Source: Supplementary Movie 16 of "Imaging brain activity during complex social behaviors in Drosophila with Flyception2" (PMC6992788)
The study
The authors track freely walking adult Drosophila males through a window in the head and image chosen brain neurons while the male is alone or with a female.

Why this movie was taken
It belongs to the mAL set (GABAergic interneurons; number matched by file order and text, its full caption was not available). Male: R25E04-Gal4, UAS-GCaMP6s, UAS-myr-tdTomato, with a virgin female. Panels, left to right, as in the sister movies: arena view (blue dot male, red dot female; arena 44 x 40 mm); fly view, with three bright retroreflective beads on the coverslip over the male's head; tdTomato (calcium-independent reference); GCaMP6s (brighter when calcium rises); tdTomato overlaid with the GCaMP6s/tdTomato ratio in rainbow pseudocolour within the segmented neurons. Head views are rotated so the male faces down. In sister movies a slashed-o marks frames excluded for poor quality. Fluorescence and arena views were recorded at 50 Hz; playback rate and exact duration are not stated. Many frames are repeats.

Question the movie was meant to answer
Does the mAL signal change, and how does any change relate in time to the behaviour of the two flies?

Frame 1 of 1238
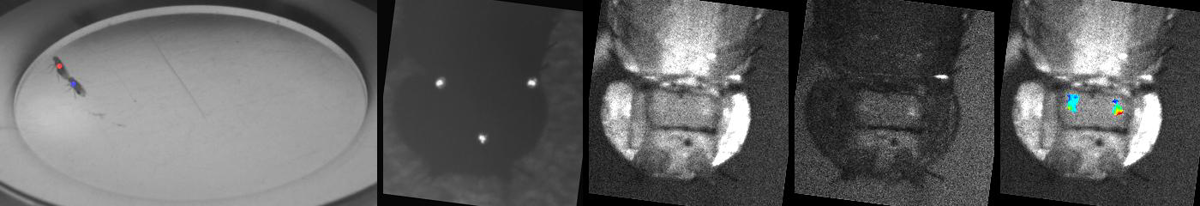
The mAL neurons are GABAergic interneurons in the male's brain that help decide whether he courts. In other work, a male taps a fly with his forelegs, and taste neurons there detect its cuticular pheromones. This contact signal reaches the courtship-promoting P1 neurons by an excitatory route (vAB3) and, in parallel, through mAL, which inhibits P1. Female cues thus recruit excitation and inhibition together, and the balance probably sets how readily he courts, while male cues favour inhibition through mAL. Here R25E04-Gal4 drives GCaMP6s to report calcium, while myr-tdTomato provides a reference, so their ratio partly corrects for head movement and focus. The experiment asks whether mAL calcium changes as a freely walking male meets a virgin female, and whether it follows contact, proximity or his own actions.

The male is already within about a body length of the female, the pair lined up near the arena edge, close enough for contact, though no tap can be resolved. GCaMP6s is dim within the head window. The segmented mAL region on one side has a mostly low ratio, assuming the usual rainbow order, while the other is smaller and mixed, with some high pixels. With so few noisy pixels, that asymmetry may not be neural, and one frame cannot establish a baseline.

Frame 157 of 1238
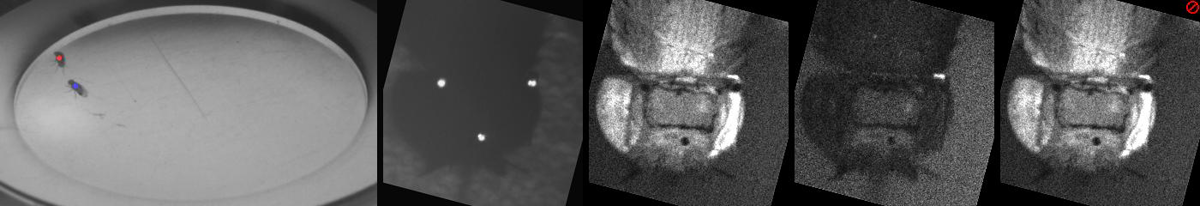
The male's mAL neurons give no clear calcium response while the female separates from him. He stays almost in place with his head pointing roughly toward her and turns only slightly, while she moves off toward the arena edge and reorients repeatedly. The distance between their centres grows from about 4 mm to nearly 7 mm and is still about 6 mm at the end, so a foreleg tap is now unlikely, though his legs are not resolved.

GCaMP6s stays dim in the head window. In the usable frames the ratio is mostly low to intermediate. The higher values on one side dip as she leaves, then return and are strongest when she has already stood well away from him for some time, before fading; the other side does not share them. Contact-driven input cannot easily explain a rise that comes after the gap has opened, which weakens any neural reading of the initial asymmetry.

From midway on, frames are excluded off and on for quality, so the missing ratio does not mean mAL has gone silent.

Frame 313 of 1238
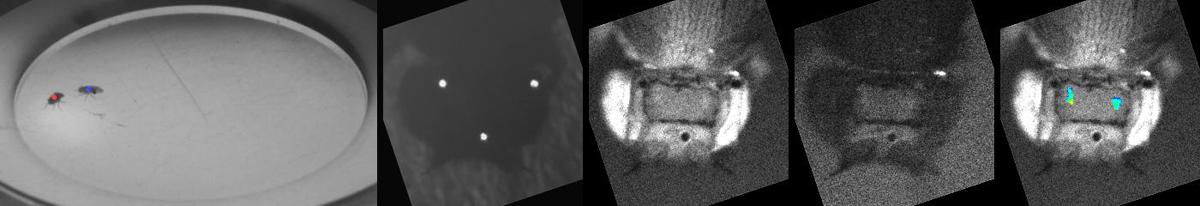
The male turns to keep facing the female as she comes back and passes in front of him, and his mAL neurons show no shared calcium rise during this encounter. She approaches from about 6 mm to under 4 mm between centres and lines up almost touching, with her body just in front of his face, close enough for foreleg contact. She then moves round him, and he turns by about 45 degrees in the same direction, so his head keeps pointing roughly at her while the gap reopens a little. This is orientation toward the female, the first step of courtship in other work, though no tap is resolved.

The ratio is excluded only off and on during her approach, and the usable frames between are low on both sides. While she is closest, one side rises to intermediate values for a few frames while the other stays low. As they begin to part, the opposite side instead flickers between low and high in a shrunken segment. Shared pheromone input should raise both sides together, and raw GCaMP6s shows no flash, so motion or segmentation error explains these better than mAL firing.

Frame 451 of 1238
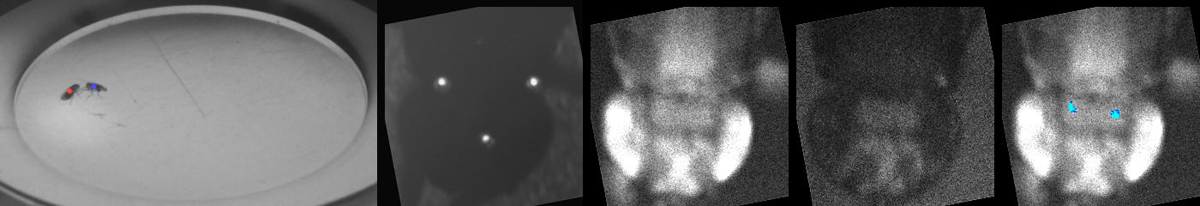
The male's mAL neurons show no clear calcium response as the female returns to his head. He stays in place, facing roughly toward her and turning only slightly, and she does most of the moving: she pauses a short way off while changing heading, then closes the gap until she meets the front of his body. In the last frames he shifts his body and the pair stay almost touching.

GCaMP6s remains dim throughout her approach. Soon after the start, while she is still apart from him, one small segment shows a few high values; after that the ratio stays low to low-intermediate on both sides as she closes in, so it does not follow her distance. Her closeness therefore does not visibly recruit mAL here. Because she is at his face, foreleg contact is possible, but no tap is resolved.

A curved, bright limb-like structure passes close in front of his face during her approach and could be a leg, his or hers. His head then leaves the focal plane, probably because he lifts or pitches it, so the low ratio at closest approach cannot rule out a contact response.

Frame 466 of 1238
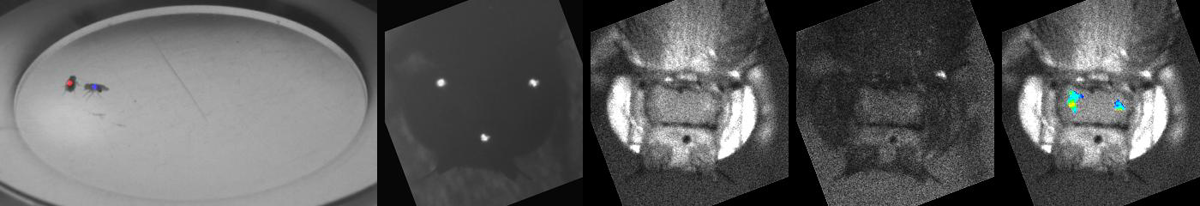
The male's mAL neurons still show no convincing calcium response with the female right beside him, and this stretch can be read better than the last. His head returns to the focal plane as he turns slightly, while she stays almost touching and swings her body to a new angle. The ratio stays low on both sides as focus recovers, so the earlier low reading was probably not just blur, although a brief response remains possible.

At the end, one side rises to intermediate values with a small high patch, while the other stays mostly low. Raw GCaMP6s does not brighten to match, and the segmented area is changing as the head sharpens, so segmentation or noise is likelier than one-sided firing.

The soft structure beside his eye slides along it and disappears within a few frames, and others appear beside his head and thorax. These are probably legs, perhaps his own as he steps, but a tap cannot be identified.

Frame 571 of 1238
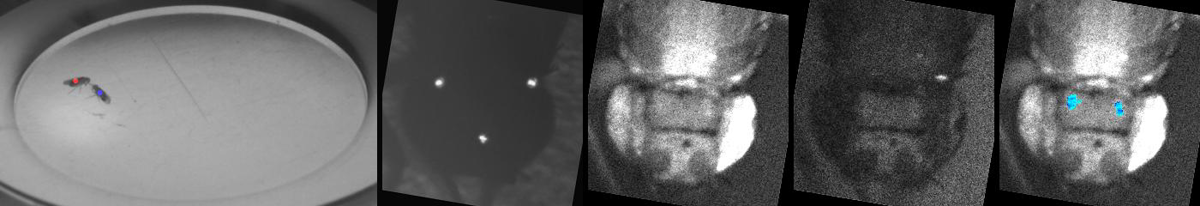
The male's mAL neurons stay near their low calcium level although the female remains within contact range in front of him, so her sustained closeness still does not visibly recruit this inhibition. After a small turn early on he hardly moves for most of the interval, his head pointing almost straight at her while she stands across his body axis, almost touching. She then swings round, and only after that does he turn again, keeping his head against the near end of her body. This is probably orientation toward her; no wing extension or tap can be made out.

The ratio is low to low-intermediate on both sides before, during and after these turns, and GCaMP6s shows no flash. The high patch seen at the start is gone by the next usable view, which supports the noise reading. The few higher pixels that recur on the other side sit along the segment's lower edge and do not follow behaviour.

His head blurs during the turn, probably as it tilts or lifts, so a small response then could be missed. If mAL is truly quiet, inhibition onto P1 is probably weak here, but P1 is not imaged.

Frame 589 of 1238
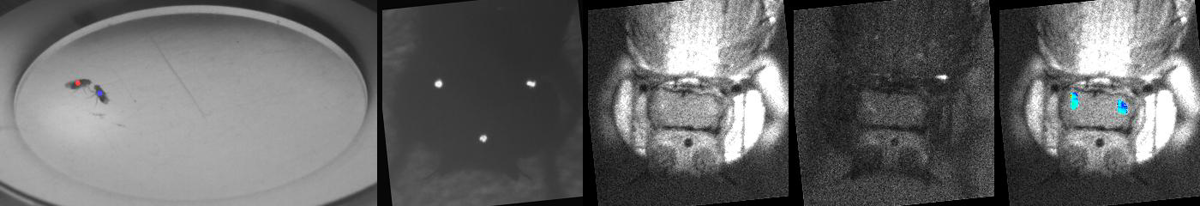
The male's mAL neurons stay at low calcium through another small turn, now with a leg visible beside his head. He pivots early and then holds still, while the female shifts only slightly and stays almost touching. As he turns, his head briefly defocuses and a bright limb-like structure juts out beside one eye. Once the head sharpens, a similar structure lies along that eye, then moves slightly away from it. It is probably his own foreleg, judging by its position beside the neck and eye, either stepping or held forward. Neither a tap on the female nor grooming can be identified.

The ratio remains low to low-intermediate on both sides after focus returns, and GCaMP6s shows no flash. The segments' brief shrinkage accompanies the blur, and a few higher pixels at one edge vanish by the end, so neither suggests a calcium change. Leg movement near her therefore does not visibly recruit mAL here, but without confirmed contact this does not test its pheromone response.

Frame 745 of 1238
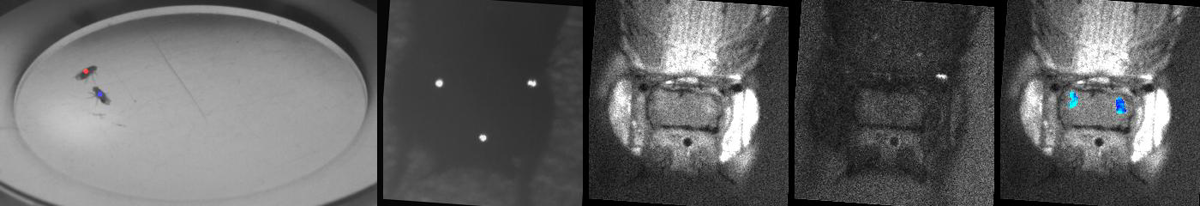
The male's mAL neurons stay at low calcium while he stands almost motionless, facing the female, and she turns her rear to him and steps away. Early on he turns very slightly, and the leg-like structure beside his eye disappears, probably because he sets that leg down or draws it back. Over the same period she swings round until her translucent wings point toward him, and the distance between their centres grows by about 2 mm, most of a body length. Both then hold nearly still until she turns again toward the end, without an evident response from him.

His head stays sharp after the first turn, so this long pause is the best baseline so far, although it is a baseline with a clear gap between the flies. The ratio flickers between low and low-intermediate, differently on each side, and raw GCaMP6s shows no flash. The darker patch on one side as she turns is within that flicker. The baseline lacks the earlier isolated high pixels, consistent with their link to blur or unstable segmentation.

He keeps facing her but neither follows nor extends a wing, and no rise in mAL accompanies this inactivity. Weak courtship drive could explain it, although steady mAL inhibition without a calcium rise remains possible.

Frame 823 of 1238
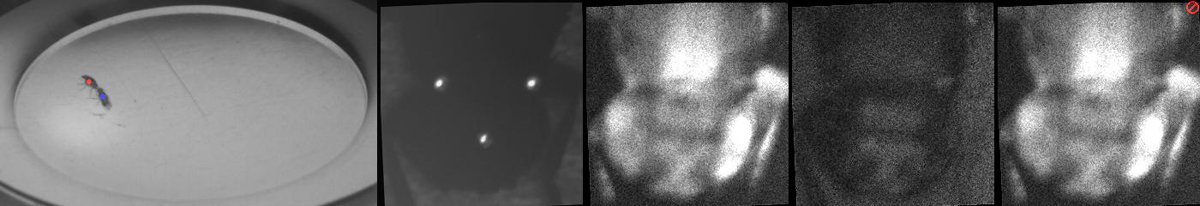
The male's mAL neurons stay at low calcium while the female comes back to him, but the moment of closest contact cannot be read. She first swings one way beside him, then swings back and closes the gap, while he stands still with a sharp head. The ratio remains low to low-intermediate on both sides, and GCaMP6s shows no flash, so her approach again does not visibly recruit mAL.

He starts to move only once she is almost touching. He turns by a small angle, soft limb-like structures appear beside his thorax and eye, and he then turns back as the pair line up nearly end to end. These are probably his own legs stepping, although a reach toward her is possible. One segment becomes patchy during the turn, without a consistent ratio rise.

At the end his head leaves focus while a thin, probably leg-like structure beside the eye looks sharper. His head has therefore probably changed height or pitch, as in a lunge or step. With the ratio excluded, a tap-evoked mAL response then would be missed.

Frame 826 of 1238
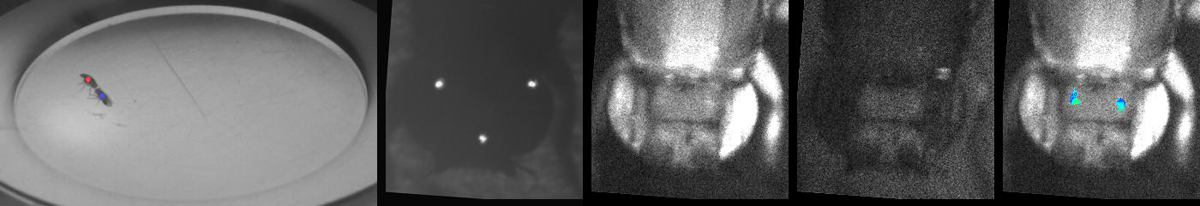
The male's mAL neurons return to view with no strong calcium signal, while he and the female stay lined up almost end to end and nearly touching. His head has come back into the focal plane within a few frames, so the preceding change in height or pitch was brief. The ratio is low to intermediate on both sides, with a few higher pixels on one side, and GCaMP6s shows no matching flash there. The small bright GCaMP6s spot near the neck and eye lies outside the segmented neurons and is probably cuticle or a leg.

This tempers my last note: GCaMP6s typically decays over hundreds of milliseconds or longer, so a large response during such a short gap would probably still be visible. A weak response, or one still building, remains possible. The leg-like structure persists beside his eye, but no tap on the female can be identified.

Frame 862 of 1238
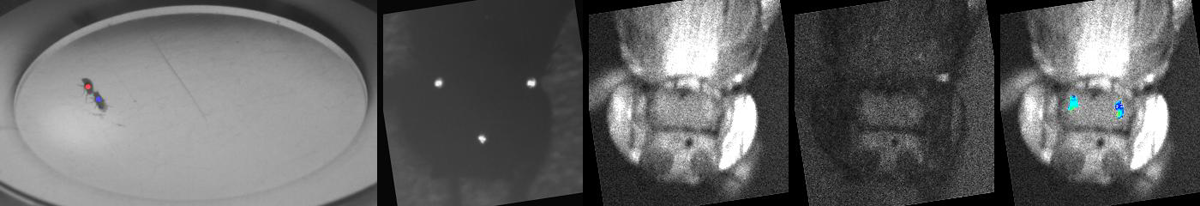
The male's mAL neurons stay at low calcium as he turns beside the female, so no delayed response develops after the unreadable close approach. He first pivots slightly one way, then swings steadily back past his starting heading, and the pair draw a little closer while remaining nearly end to end. His head is sharp for most of the turn. The ratio stays low to low-intermediate on both sides and GCaMP6s shows no flash. One segment briefly splits and shrinks, then recovers, and the few higher pixels do not persist, so this looks like segmentation flicker.

The limb beside his eye bends, lies back along the eye and is gone by the end, while another shows on the opposite side of his neck. That sequence fits his own legs stepping through the turn better than a reach toward her, and no tap can be identified. The bright GCaMP6s spot keeps its place on the head as the limb moves, so it is probably cuticle or window material, not a leg as I had allowed.

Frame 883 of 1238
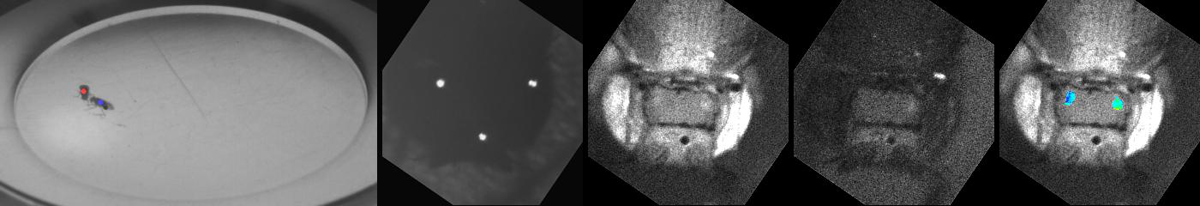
The male's mAL neurons still show no convincing calcium response as he finishes his turn and settles with his head toward the female. Most of the rotation, about 35 degrees, comes early and then slows, while she shifts her angle slightly and stays almost touching his head.

During the fast phase a limb bends out beside his eye, swings away and is gone as the turn slows, again like his own stepping leg. Soft limb-like structures also appear in front of his face and are gone by the end. They could be his forelegs or hers, so a reach or tap is possible but cannot be identified.

One side's ratio climbs from low to low-intermediate during the turn and ends with some intermediate pixels, while the other side ends lower. Raw GCaMP6s shows no matching flash. Such opposing changes fit focus and segmentation flicker, especially as his head softens and then sharpens, better than shared pheromone input, although a weak one-sided response cannot be excluded.

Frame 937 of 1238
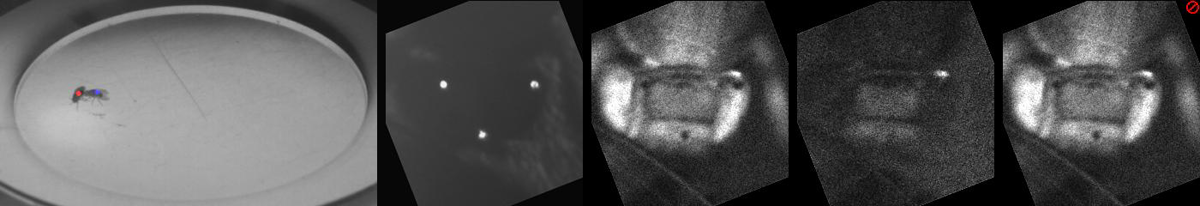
The male now spreads his wings at the female, and his mAL neurons show no consistent calcium change with it. He finishes turning to face her flank and moves up until his head is almost against her. Early in the interval his wings begin to part; soon both stand away from his body with the abdomen visible between them, and they remain spread to the end. In other work song uses one extended wing, while spreading of both wings is also reported in courtship [PMC12407689], so this is probably a courtship display, although a threat is possible and no sound was recorded. He is thus probably courting.

A limb first arches out behind his eye, as in a step. As the wings open, bright patches appear ahead of his face, one or two at a time, and then vanish. They show in both channels, so they are probably autofluorescent cuticle, perhaps his foreleg tips or part of her; a tap is possible but not identified.

The ratio reaches intermediate values mainly on one side for single frames, while the other stays low-intermediate, and it is low again once the patches vanish. The segments are small and ragged and several frames are excluded, so the later scattered high values are probably noise. Raw GCaMP6s shows no flash. The thin line ahead of him at the end may be her wing edge.

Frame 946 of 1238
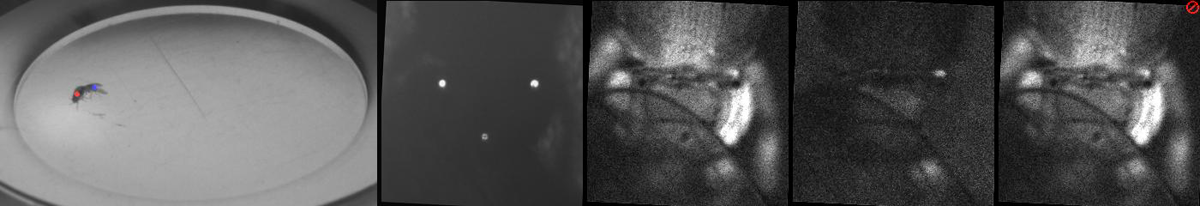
The male keeps both wings spread as his head comes under the edge of what is almost certainly the female's wing, so he is probably still displaying to her at the closest point so far while mAL calcium cannot be read. The thin line I tentatively called her wing edge crosses first one eye and the corner of his face, then arcs across the head window to the other eye. Beyond it his tissue and the front bead dim but remain visible, as expected beneath a thin, translucent wing. It covers the front of his head, so he is facing her. He turns slowly at first, then faster, as the pair angle together, so his turn and her movement probably both contribute.

Such closeness makes touch and pheromone contact likely, but no foreleg tap can be identified. The ratio stays excluded throughout. Raw GCaMP6s shows no flash in the uncovered window, and its dimming elsewhere reflects the wing, not falling calcium. The bright patch ahead of his face appears in both channels, so it is probably autofluorescent cuticle, from her body or a leg.

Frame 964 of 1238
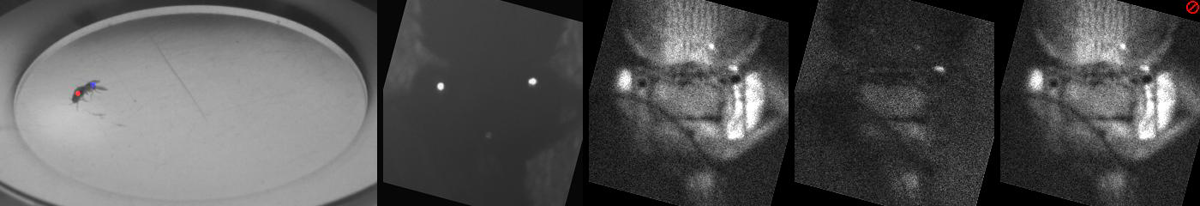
The male holds his wings widely apart while his head stays partly beneath the female's wing, and his mAL response still cannot be read. His two wings stand out at a wide angle, and his abdomen no longer shows between them, perhaps because it is bent down beneath him as in an attempt to mount, although the arena view is too coarse to confirm this. He finishes the faster part of his turn early and then nearly stops, with his head over the near end of her body.

The female's wing edge holds its diagonal course across his head at first, then slips off much of the window by the end, and the bead on that side flickers before returning. The opposite eye sharpens, with a dark seam emerging along it, probably because his head rolls or changes height. The head window brightens in GCaMP6s at the end, but tdTomato brightens there too, so uncovering or refocusing explains it better than calcium.

The patch ahead of his face splits, then appears single and nearer the midline, while soft limb-like structures shift beside the clearer eye. These could be his legs or hers. Touch is likely, but no tap can be identified, and with the ratio excluded even a modest mAL response would go unseen.

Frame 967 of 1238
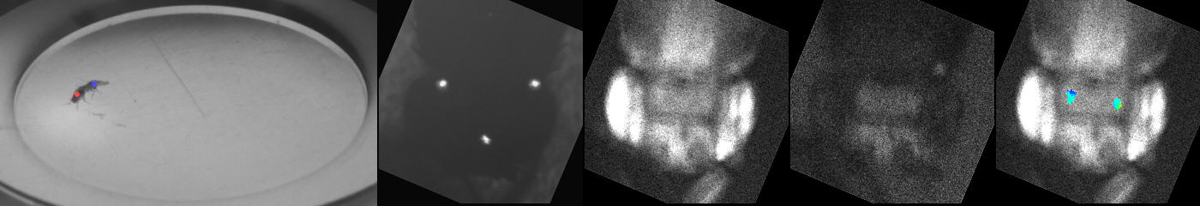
The male draws his wings back together and his head comes clear of the female's wing, and his mAL neurons return to view without a strong calcium signal. The wide gap between his wings closes within a few frames as the overlap ends, so the display stops with, or just before, the closest contact. Her wing edge no longer crosses the head window, both eyes and all three beads are uncovered, and he turns by a small angle while still facing her. The bright spot near his neck softens, so the focal plane has probably also shifted relative to his head as it moved.

The ratio is mostly low-intermediate on both sides, with a low patch on one and a few intermediate pixels on the other. GCaMP6s shows no matching flash there, and both segments are small. A large, lasting mAL response to the close overlap would probably still be detectable, but a weak or brief one could have decayed unseen.

An elongated structure now lies ahead and to one side of his face, brightest in tdTomato. It is probably autofluorescent cuticle, from a leg or the female's body, so contact remains possible but no tap can be identified.

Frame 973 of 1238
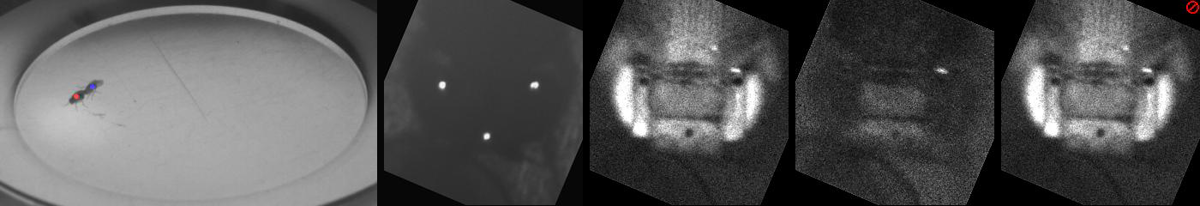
The male's wings are now folded over his back and his head settles beside the female as he turns slightly, still facing her and almost touching. The neck border, the rim of the head window and the front of the head come into focus together, while the softer structures at his face fade, so he has probably lowered or tilted his head. The bright GCaMP6s spot sharpens along with these surface features, supporting cuticle or window material.

His mAL neurons show no calcium rise before they are lost. The ratio stays mostly low to low-intermediate as one segment shrinks to a few pixels, GCaMP6s shows no neural flash, and the ratio is then excluded. The places where the neurons lie no longer stand out from their surroundings in tdTomato either, so their loss probably reflects a change of head tilt or depth, not silence.

The elongated structure ahead of his face disappears as his head moves, and a faint, broad, curved-edged shape appears in GCaMP6s, probably the female's wing or body. A reach or lunge toward her is possible, but no tap can be identified.

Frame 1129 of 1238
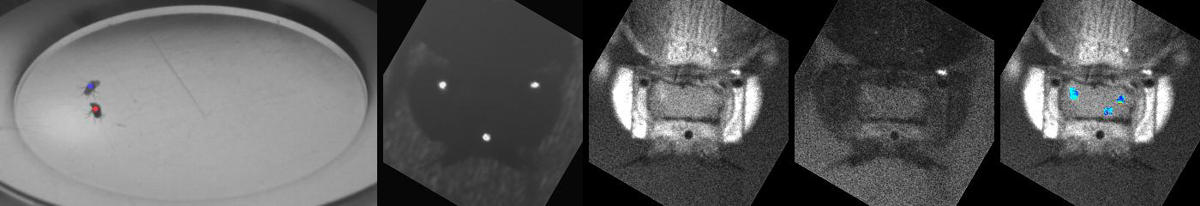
After his wing display the male lets the female leave without following her, and his mAL neurons come back into view at low calcium around the separation. Early on she swings to a new angle, then stays almost touching his head while his wings remain folded. He later turns slightly as she reorients, and she then walks off, opening a clear gap while he holds his place, still facing roughly toward her. The lack of pursuit suggests his courtship drive is weak or has fallen since the display, although P1 is not imaged.

The ratio is excluded for most of the time she stays, so a response to contact could have gone unread. One brief usable view shortly before she leaves is low on both sides, and from her departure on the ratio returns off and on, low to low-intermediate in small segments. Raw GCaMP6s at the same places shows no rise relative to tdTomato during the excluded stretch, which argues against a large response.

His head sharpens gradually, and the neurons are segmented most steadily when the eyes and window rim are crispest. The paired dark structures ahead of his face are probably his antennae or forelegs, silhouetted against the brighter floor; they do not show a tap.

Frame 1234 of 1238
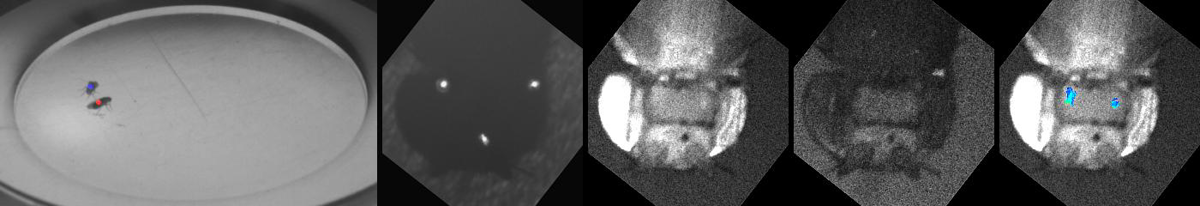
The male's mAL neurons stay at low calcium as the female returns to his head, in one of the clearest views of an approach so far. After the earlier parting she swings round, closes the gap and meets the front of his body, staying there for a while before she turns across him. He holds still, facing roughly toward her, with a sharp head and folded wings. The ratio remains low to low-intermediate on both sides, with only scattered higher pixels at one segment's edge, and GCaMP6s shows no flash. The small segment near the midline drops out, probably because segmentation is unstable.

In the arena view her body reaches his head and forelegs, so foreleg contact is possible here. The head view shows no limb or cuticle ahead of his face, and the paired dark structures there barely change, so a tap cannot be identified; she may lie below its focal plane. If they did touch, it evoked no strong mAL response.

Only at the end does he turn slightly. The front bead streaks and the eyes become unequal, probably as his head rolls, yet the ratio stays low. Neither her closeness nor his turn visibly recruits mAL here, and a confirmed contact response remains untested.

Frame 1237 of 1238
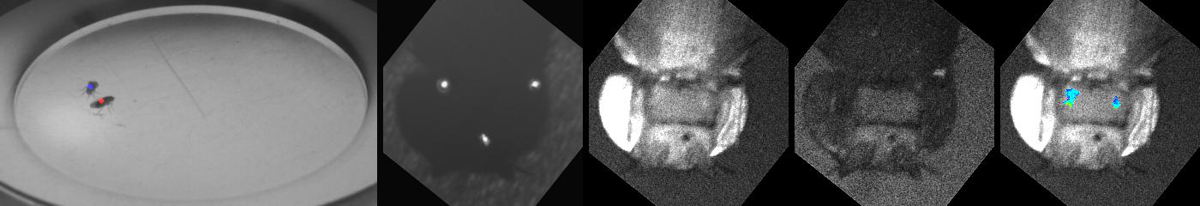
The male's mAL neurons stay at low calcium to the end of the movie, with no visible change in either fly. He holds his place with the female almost touching him, and the space ahead of his face stays clear. His eyes remain unequal, so the probable head roll is a held posture, while the window stays sharp enough to read the neurons. The ratio is low to low-intermediate on both sides. The few higher pixels are again at one segment's lower edge, and GCaMP6s does not brighten to match, so this is flicker.

These last frames are too brief to exclude a slow response to his final turn. Across the readable parts of the movie, neither her nearness nor his turns toward her reliably raised mAL calcium, and the readable part of his wing display showed no consistent rise. That fits a pathway that needs foreleg contact taste, as known from other work, but no tap was identified here and the closest overlap was unreadable, so that explanation remains untested.

